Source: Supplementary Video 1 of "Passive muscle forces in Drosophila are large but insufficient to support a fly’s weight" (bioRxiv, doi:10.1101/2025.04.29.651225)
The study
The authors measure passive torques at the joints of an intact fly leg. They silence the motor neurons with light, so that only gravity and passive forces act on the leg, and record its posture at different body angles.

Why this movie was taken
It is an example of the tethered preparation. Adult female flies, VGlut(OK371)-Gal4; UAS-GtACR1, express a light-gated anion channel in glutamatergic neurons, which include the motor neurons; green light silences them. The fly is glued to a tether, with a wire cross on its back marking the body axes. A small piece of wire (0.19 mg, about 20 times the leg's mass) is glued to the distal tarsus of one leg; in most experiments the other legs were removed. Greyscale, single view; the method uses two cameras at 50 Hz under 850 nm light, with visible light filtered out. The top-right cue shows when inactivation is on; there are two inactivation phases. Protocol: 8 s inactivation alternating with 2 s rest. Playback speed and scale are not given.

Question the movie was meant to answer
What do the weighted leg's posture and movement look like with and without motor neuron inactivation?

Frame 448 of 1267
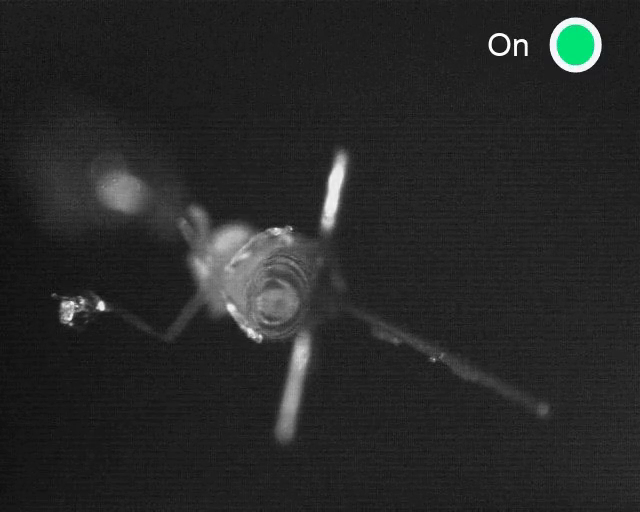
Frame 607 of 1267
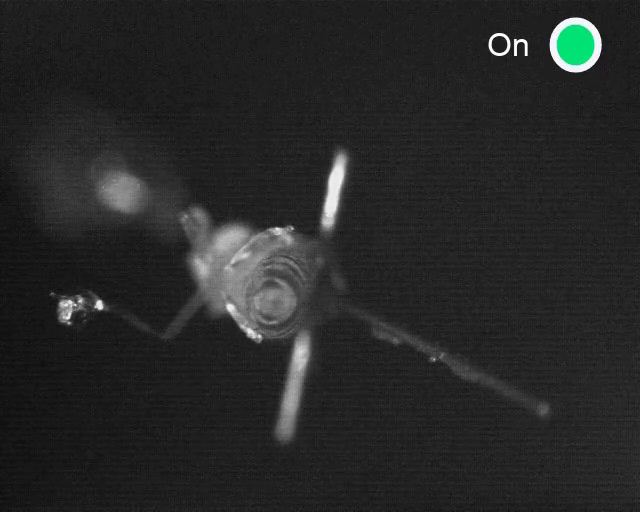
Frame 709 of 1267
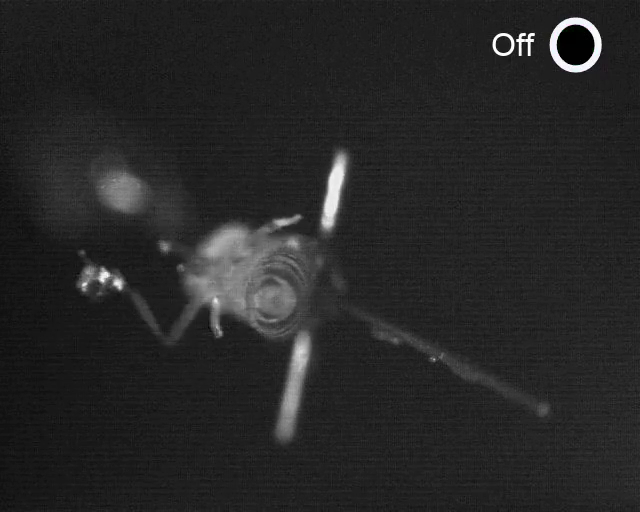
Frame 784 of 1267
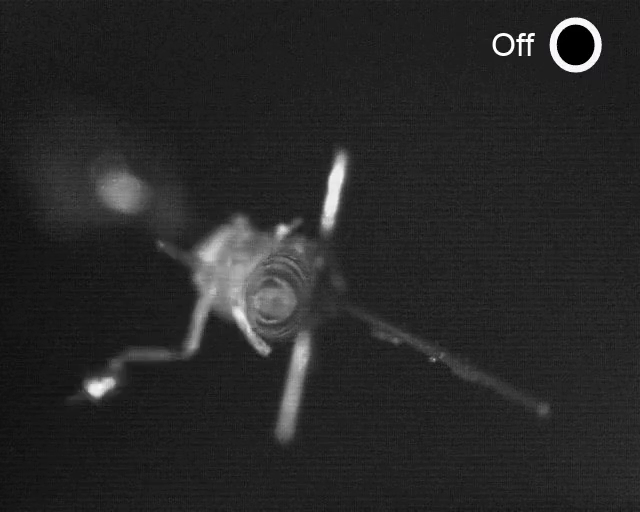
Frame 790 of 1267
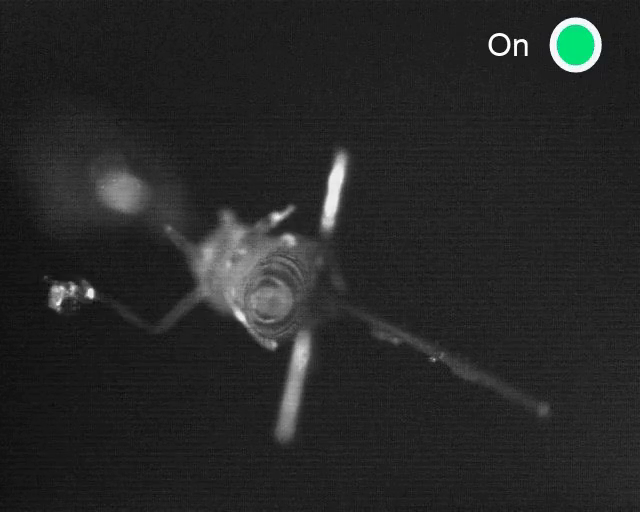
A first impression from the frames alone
Unloaded stumps settle into different silenced postures in the two light periods, while the weighted leg returns to a similar one. Seen: in the first inactivation (frames 326-652) two stumps near the head lie almost together, and a glinting pair lies along both sides of the abdomen. In the second (frames 832-1194) one stump points alone toward the head, another projects free of the abdomen on the side opposite the weighted leg, and only the one on the weighted leg's side still lies along the abdomen. Each arrangement persists almost unchanged for most of its light period, yet the weighted leg ends bent and outward both times. Inference: with little gravitational torque, a silenced joint may have a broad range of near-stable postures and stay near where activity left it, because of friction, history-dependent muscle stiffness (thixotropy), a catch-like state or damaged joints. The heavy wire may overcome this and make the intact leg look more repeatable. If so, an unloaded leg has no single passive rest posture, which would matter for torque estimates that assume one. Limits: two phases, one view, and uncertain stump identity.

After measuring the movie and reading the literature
Silenced leg stumps differ, but slowly creep closer
In one fly silenced twice, the four tracked unweighted appendages (probable leg stumps) ended in partly different positions, but three of the four moved closer to their other-trial position over seconds rather than staying where activity left them, and one nearly matched.

What cannot be tested comes first. One camera gives no 3D joint angles, the movie holds two silenced periods of one fly, and there is no unweighted intact leg. So a dead band in the joints, and a steadying effect of the wire, are not shown here.

The first reader saw that the stumps rest differently in the two periods and proposed that an unloaded silenced joint stays near where activity left it. The different arrangements are real. The fixed cross agrees between periods to 0.3 px and no kept frames repeat. But the description as static is wrong for one stump. The left stump's tip began 40 px apart and ended 6 px apart; its projected angles began about 58 degrees apart, crossed, and ended about 6 apart, still creeping. In all, three of four tracked appendages ended closer to their other-period position than they started, whatever base point was chosen within 6 px. Two of those three remained clearly apart, by about 36 and 14 degrees.

Several results go against a simple account. The fourth stump, along the abdomen, ended farther apart. The far-side stump's phase-1 course is unreliable: forward and backward tracking disagree by 12 px, although pictures show it on the abdomen in one period and free in the other. The short stub's identity is uncertain. The weight tag also creeps for seconds and ended 12.7 px apart, more than the left stump, so neither slow creep nor poor repeatability sets every stump apart from the loaded leg.

My reading is slow viscoelastic relaxation toward a preferred posture, stopped short by friction, joint coupling or contact. The motion is seen; every cause is inferred. Contact may fully explain the two stumps that touch the abdomen, and foreshortening may explain part of the short stub's difference.

The source paper already makes the central point for the weighted leg: about 10 degrees of rest-angle scatter, friction and coupling preventing a unique rest position, and less scatter with heavier weights. All figures of the tethered experiment were opened; none plots the stumps, and the text I found mentions stubs only for entanglement. The nearest independent paper I opened, PMC3739007, reports a resting-state range, approach-dependent rest angles and passive movements lasting several seconds in larger insects. The other movie is a simulation.

What is left is a small example, in one fly, of a known kind of behaviour.

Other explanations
1. Contact or entanglement. For: C and D lie on the abdomen in phase 1, D in both; A ends overlapping B. Methods say legs get entangled with stubs and such trials were excluded. Against: B looks free in phase 2 and, before A reaches it, in phase 1. About 0.5 as main cause for C and D; not shown.
2. Projection of multi-joint stumps. For: one camera, A's apparent length changes 29 to 49 px. Equal 3D angles cannot be shown or excluded. About 0.3 as a substantial contributor, chiefly to B.
3. Incomplete relaxation only. For: A still drifts. Against: B and C plateau apart. About 0.2.
4. Thixotropy, catch-like state, damaged joints: no test here; at most 0.1 each.
5. Incomplete silencing. Against: quiet in both phases, vigorous motion after light off. About 0.05.
6. Image drift or repeated frames: rejected (cross stable; no repeats among kept frames).

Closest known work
Source preprint (PMC12324252, opened by DOI): same idea for the weighted intact leg, that friction and coupling give a range of rest angles and load narrows it; no stump time course. PMC3739007 (Ache and Matheson 2013, opened) is the nearest independent result: denervated locust and false stick insect legs have a 'resting-state range', resting angles in isolated Pseudoproscopia hind legs differ by direction of approach, and passive extensions 'usually continued at very low velocities for several seconds'. Left as new: only that a similar slow approach with leftover differences is visible in cut, unweighted stumps of one optogenetically silenced fly. Papers cited by the source for the ~10 deg difference were not opened. PMC10560558, PMC4988472, PMC4892447 (thixotropy; search openings only) are possible mechanisms in other animals.

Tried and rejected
Frame-to-frame tracking (cross drifted ~4 px; replaced). All stumps keep their onset posture (A moved about 79 deg). Weighted leg clearly more repeatable: tag gap 12.7 px exceeds A's 6.0 px, and as an angle 1.5-4 deg overlaps A's 3-10 deg, though smaller than B, C and D. Slow creep as special to stumps (the tag creeps too). Threshold centroid of the weight (included the blurred head blob; not used). Forward tracking of C in phase 1 (slid). Image drift and repeated frames.

